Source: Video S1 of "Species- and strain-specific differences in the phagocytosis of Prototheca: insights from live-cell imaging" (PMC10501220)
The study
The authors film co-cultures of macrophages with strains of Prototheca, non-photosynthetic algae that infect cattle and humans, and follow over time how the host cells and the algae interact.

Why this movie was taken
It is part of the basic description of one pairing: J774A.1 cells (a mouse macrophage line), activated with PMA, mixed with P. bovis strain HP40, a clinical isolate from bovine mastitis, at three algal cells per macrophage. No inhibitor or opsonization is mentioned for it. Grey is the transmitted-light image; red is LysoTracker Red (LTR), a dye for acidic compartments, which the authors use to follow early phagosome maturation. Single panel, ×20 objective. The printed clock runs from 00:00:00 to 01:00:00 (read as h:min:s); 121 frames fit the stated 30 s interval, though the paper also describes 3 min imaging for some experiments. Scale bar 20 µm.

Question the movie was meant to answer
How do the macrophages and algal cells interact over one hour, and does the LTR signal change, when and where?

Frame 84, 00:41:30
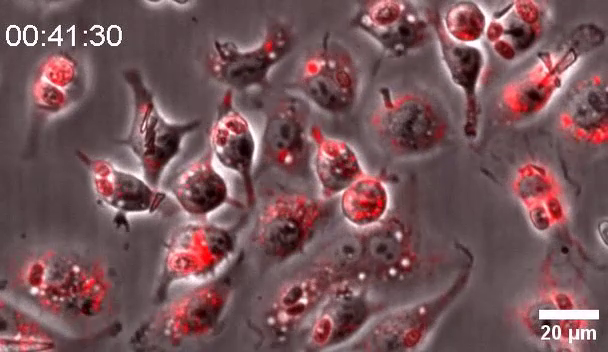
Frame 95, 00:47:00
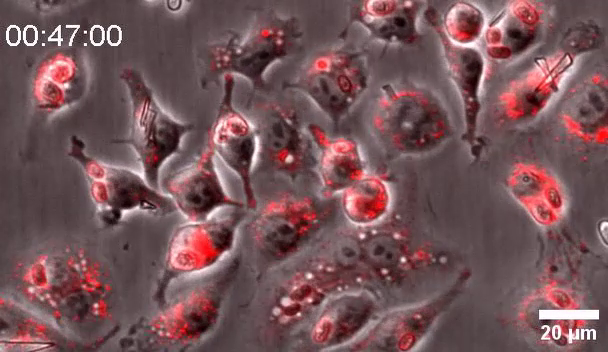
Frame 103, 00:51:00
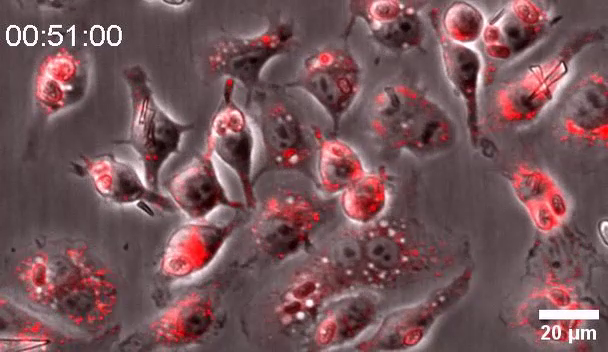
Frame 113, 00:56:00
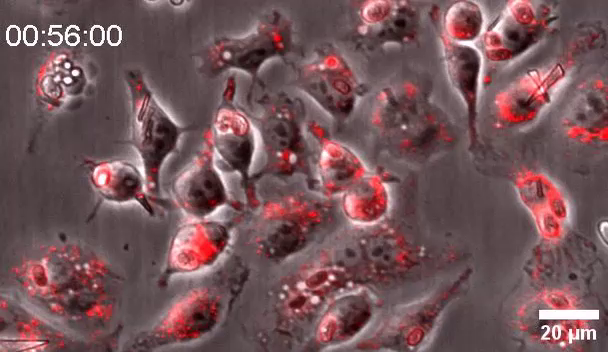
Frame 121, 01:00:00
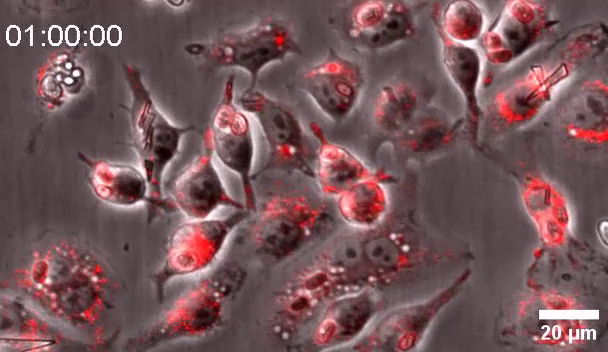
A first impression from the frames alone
Acidity is lost from a second, separate phagosome and the host stops moving after the rosette opens. LTR leaves the second alga's compartment at about 53:00-53:30, roughly a minute after the rosette's signal vanishes. LTR then survives mainly along one side, blebs appear, and the cell hardly moves to 01:00:00, while neighbours keep both LTR and motility. The delay suggests injury spreading from one ruptured compartment to another or to the whole cell, rather than two independent events. The small bodies turn highly refractile only about 2 min after they appear, which would fit a fall in the density of the surrounding host cytoplasm if the plasma membrane had become leaky. That reading is a guess. An angular particle seen on or in this cell earlier could also have damaged it.

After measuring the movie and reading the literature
One macrophage fails after a swallowed alga opens
In one filmed macrophage a swallowed alga opened and lost its acid-dye signal, a second swallowed alga lost its signal about a minute later, and the host cell then paled, blebbed and nearly stopped moving; in the only other clear opening found, neighbouring compartments kept most of their signal.

Cause and mechanism are untested: no marker of phagosome damage, cytosol leakage or membrane failure was filmed, and the sequence was seen in one cell. Two clear openings with LTR loss were found in six movies; a second phagosome was promptly lost in one of them.

The macrophage in Video S1 holds two algae in separate LTR-positive compartments, the upper one many-bodied. Between 51:30 and 52:00 the upper alga opens, its bodies scatter, and its red excess drops from 146 to 54. The second stays bright for two frames and then falls from 106 to 55 at 53:00; its half-loss comes 60-80 s after the first. Blebs and refractile bodies follow at 53:30-54:00. Whole-cell red drops to 0.34, against 0.86-1.10 in five other cells, while a left rim keeps most of its signal. The observation is right, with one correction: the cell was already compact and slow, and its movement then fell further, 5.9 to 3.3.

Order within the final minute is less clear than half-points suggest. The second alga's half-loss precedes the host's optical half-change by 30-55 s, but both begin in the same frame, and some host edges change as early as 52:00. So injury spreading between compartments cannot be separated from failure of the whole cell. The second alga also gains red for two frames, and host red rises briefly. Released dye being retaken would explain this, but moving algal bodies or colour bleed could too.

Video S6 (HP41, iBMDM) gives the comparison. An alga opens at 35:30 and loses its red within two frames; three neighbouring phagosomes are not promptly affected and the host does not visibly collapse over 24 min. Yet their red drifts down by 15-21% and the host's movement roughly halves. Opening is thus not sufficient for prompt loss elsewhere, though not shown harmless; host and strain differ.

I favour one breached phagosome followed by lytic failure of the cell (55%). Direct compartment injury (20%) and a host already failing (15%) remain live: the right-hand zone darkened before opening. Two particle-bearing cells kept their signal, so the particle alone is unlikely.

The source text and figures I read do not report it; Fig. S1 was not opened and HP40 in Fig. S2 is illegible. The nearest work opened, on ruptured Coccidioides spherules, measures bulk inflammasome output. What remains new is a minute-scale sequence in one Prototheca-bearing macrophage. Galectin-3, a cytosolic marker and PI over many openings would decide it.

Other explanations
1. Direct injury of the second phagosome by the first, then death: about 20%. For: close compartments, 60-80 s delay, half-loss before optical half-change. Against: same-frame onset with host change; 3 of 3 neighbours in S6 not promptly lost.
2. Host already failing, with opening and phagosome loss as consequences: about 15%. For: compact and slow from frame 46; right-hand host zone darkens 53 to 34 over frames 100-104; second alga's red already 88 at frame 104, about 2 SD up, before the opening is seen. Against: no LTR loss before frame 105.
3. Angular particle: about 7%. For: one lies by the second alga from frame 28. Against: 2 of 2 particle-bearing cells measured keep 0.86 and 0.89 of red; too few to exclude it.
4. Artefact: about 3%. Against: local, stepwise, tied to structural change; neighbours unaffected.

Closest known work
Nearest opened: PMC13462806 (passages), Coccidioides: ruptured, not intact, spherules trigger IL-1beta from macrophage cultures through NLRP3/pyrin. Same: a walled, multi-celled parasite opens and macrophages respond. Differs: a fungus, about 72 h, bulk readout. Left as new: in one Prototheca-bearing macrophage, the minute-scale order of opening, loss in a second phagosome, and host failure.
PMC6294780 (passages): LysoTracker declines 6-9 min before membrane rupture in pyroptosis. Same: acidity loss around lysis. Differs: here onset is simultaneous within 30 s, so this slow prelude is not matched.
PMC13268994 (passages): cytosolic escape of Prototheca suggested from TEM at 4 h; no opening or dynamics in the passages.
PMC12153285 (passages): same group, LTR films of Prototheca; no such event in the passages.
PMC6199499 (abstract only): Candida hyphae disrupt and neutralise the phagosome. PMC4099067 (abstract only): Fusarium lyses J774 macrophages.

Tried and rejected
An automated search for abrupt, sustained red loss in six movies recovered the known focal event (second in the main list, drop 77 at frame 105). The larger main hit (frame 98) was a cell that kept its LTR; the S6 hit at frame 86 was a retracting living cell, beside an unclear alga separation; S6 x148 y136 was stable; S6 frame 73 was a real opening. Other hits were not viewed closely.
Dropped after checking: a firm lead of second-phagosome loss over host failure (same-frame onset); reuptake of dye as a shown fact (body movement and colour bleed not excluded); S6 as a wholly unaffected host (motion halved, neighbours drift down 15-21%). Bleaching or a global focus change is rejected. Particle as sufficient cause: not supported in 2 of 2 bearer cells.

